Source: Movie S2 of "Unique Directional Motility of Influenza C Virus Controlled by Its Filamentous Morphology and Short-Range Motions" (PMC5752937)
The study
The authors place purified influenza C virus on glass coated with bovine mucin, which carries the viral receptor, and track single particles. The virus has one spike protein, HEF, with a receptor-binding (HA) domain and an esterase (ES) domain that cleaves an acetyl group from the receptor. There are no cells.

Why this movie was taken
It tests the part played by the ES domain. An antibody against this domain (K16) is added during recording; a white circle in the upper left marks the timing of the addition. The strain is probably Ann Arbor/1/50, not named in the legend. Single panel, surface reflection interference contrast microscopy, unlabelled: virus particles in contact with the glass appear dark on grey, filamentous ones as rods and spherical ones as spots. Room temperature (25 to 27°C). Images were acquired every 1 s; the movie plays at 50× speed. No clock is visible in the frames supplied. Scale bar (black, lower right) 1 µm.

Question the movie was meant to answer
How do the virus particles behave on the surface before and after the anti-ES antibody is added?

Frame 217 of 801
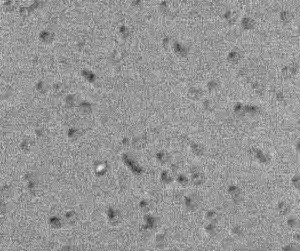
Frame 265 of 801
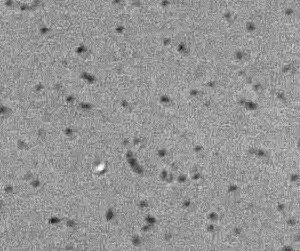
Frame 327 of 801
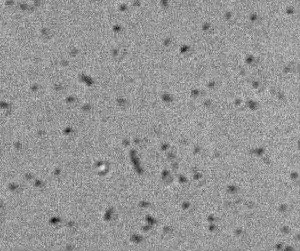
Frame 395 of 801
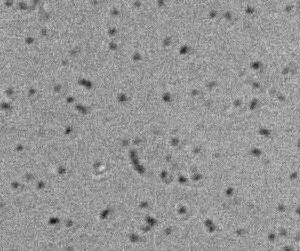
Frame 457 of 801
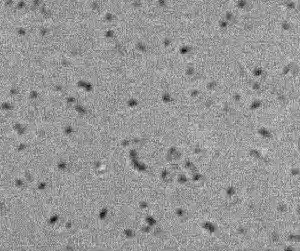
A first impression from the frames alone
After K16, elongated contacts keep turning slowly in one sense while barely travelling. Seen: the lower left-centre rod is nearly upright at frames 183-252, leans over by 321-435, and lies almost flat by 526-641, a turn of about 90° with only about 0.3-0.4 µm of travel. The contact below the upper-left rod turns by about 50-60° the same way between 265 and 663. The lower-right contact turns about 100° the opposite way between 389 and 709. The upper-left rod turns one way until about 327, then about 40° back by 801. The notes logged these as separate small turns; together they look like progressive rotation with a sense particular to each virion. Mixed senses argue against stage rotation or a fixed handedness. Inference: K16 may suppress translation more than pivoting, because one region stays anchored while the rest exchanges bonds. A run in one sense would need memory, for example cleaved receptors left on one side; purely spontaneous unbinding should wander back and forth. Four contacts are few, and the lower-right one may be two virions.

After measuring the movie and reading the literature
Antibody slows virus rods' travel more than turning
In the two influenza C rods that could be followed both before and after an antibody against the receptor-cutting part was added, travel dropped several-fold while turning dropped much less or not at all, and only one of five treated rods turned steadily in one direction.

First, what could not be tested: the comparison of travel with turning rests on two rods in one movie, without an esterase inhibitor, esterase-dead HEF or a second K16 recording.

Influenza C rods glide broadside over mucin, gripping and releasing receptors while the esterase removes those already used. The first reader saw rods that, after the anti-esterase antibody K16, kept turning in one sense while barely travelling, and suggested that translation is suppressed more than pivoting, with receptor memory sustaining the turn.

Of the four contacts named, one behaves as described. A turns about 115 deg in 610 s by two methods, with one 15 deg reversal, swinging about a point near one end. B is reliable only from 395 to 680 and turns 24 deg there. D tilts, wanders, then tilts back, and travels 0.9 um sideways. C is two spheres: one creeps past its nearly fixed neighbour and they part. Fixed templates on the same background give 1-5 deg of noise, and an imposed 90 deg came back as 84, so the turns of A and D are not fit errors.

One-sense turning is not general. In a sign-flip test only A, 1 of 5 single contacts, is more persistent than chance (p about 0.003 to 0.03), and A was chosen because it turned; B, D, E and F are not (p 0.1 to 0.98). Untreated rods in S4 and S5 also turn for long stretches. Memory is unnecessary here, though A alone does not exclude it.

The other half holds better, in 2 of 2 rods followed through the addition. D shows 7.9 deg and 7.3 px per 40 s before; in all five matched windows after, turning is 1.2-1.7-fold lower and travel 3.4-13-fold lower, and a second fitting method agrees. E hardly turned before and turned slightly more in the first windows after, then very little, while its travel fell at least about four-fold. Treated unpaired rods turn over a range that includes that of straight untreated rods, but travel far less.

Against this: turning does fall in D, E is near its noise late on, and the untreated turners S4 and S5 reach 10-48 deg per 40 s, above almost all treated windows. Some slowing of rotation is likely. The cause is inferred, not shown.

The paper reports that K16 slows movement and Fig 2D shows D and E, but no figure or text measures orientation under K16. Influenza A papers cover directed stepping, inhibitor arrest and rolling. I rate this a modest extension of known slowing. Tens of isolated rods, recorded for minutes before and after K16, would settle it.

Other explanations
1. One-sense rotation kept by a memory of cleaved receptors: about 0.1. For: A, 1 of 5 contacts, keeps one sense in 13 of 14 forty-second steps (sign-flip p about 0.003; 0.03 with 60 s steps), angular exponent 1.36. Against: 4 of 5 (B, D, E, F) fit random sign (p 0.1 to 0.98), A was picked for its turn, and A reverses once.
2. All movement, rotation included, is slowed alike and rods steer as before: about 0.3. For: untreated rods turn as they glide broadside (S4, S5), and turning per time in those is larger than after K16. Against: D and E lose far more travel than turning.
3. Neighbouring spheres changing places: shown for C (1 of 4). Not seen for A, which arrives as one contact at about frame 97-113 and never separates.
4. Contact-area changes read as angle: likely for B at 300-390 and the E step near 700; unlikely for A and D.
5. Stage rotation, drift, fit noise: excluded for A and D. They turn in opposite senses in the second half, and fixed templates drift under 2 deg in 15 of 18 runs, at most 5.9.
6. Slow settling with time, independent of K16: not excluded, since the movie has no untreated arm of equal length; S3 and S4 keep their speed for 480 and 720 s without antibody, which argues against it.

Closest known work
Nearest: PMC5752937 (source, opened): same movie, reports K16 slowing and untreated turning. Left as new: the separate measurement of travel and turning before and after K16 (2 rods).
PMC6516830 (opened, passages): filamentous influenza A steps persistently away from its NA-rich pole, along the long axis; in-plane rotation is in its simulations. Different virus and direction of travel; no travel-versus-turning comparison under an enzyme block in the passages read.
PMC5366856 (opened, passages): zanamivir blocks influenza A crawling and gliding; no orientation measurement found.
PMC6107293 (opened, passages): NA-dependent rolling of influenza A, from biolayer interferometry; no single-rod angles seen.
PMC10214370 (opened, passages): motility on receptor gradients; no in-plane angle found.
Six searches gave no paper on orientation of influenza C rods under an anti-esterase antibody; only openly licensed abstracts were searchable.

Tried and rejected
Gaussian fits of untreated rods failed or jumped in some movies; replaced by component moments. A first all-particle listing returned nothing, rerun as a check. E before K16 is contaminated by the adjoining bead from about frame 49, so the larger displacements printed for E before (5.7 px at 20 s) are inflated and were replaced by the frame-1-to-46 rate. S1 rods at (78,176) and (75,35) could not be tracked; S8 flaps too much. Contact G at (146,227) is a cluster and was dropped. A lands just before K16, so has no before value. Every second frame was measured, not full rate. One B window (3.1 px) is inflated by merging with a neighbour.

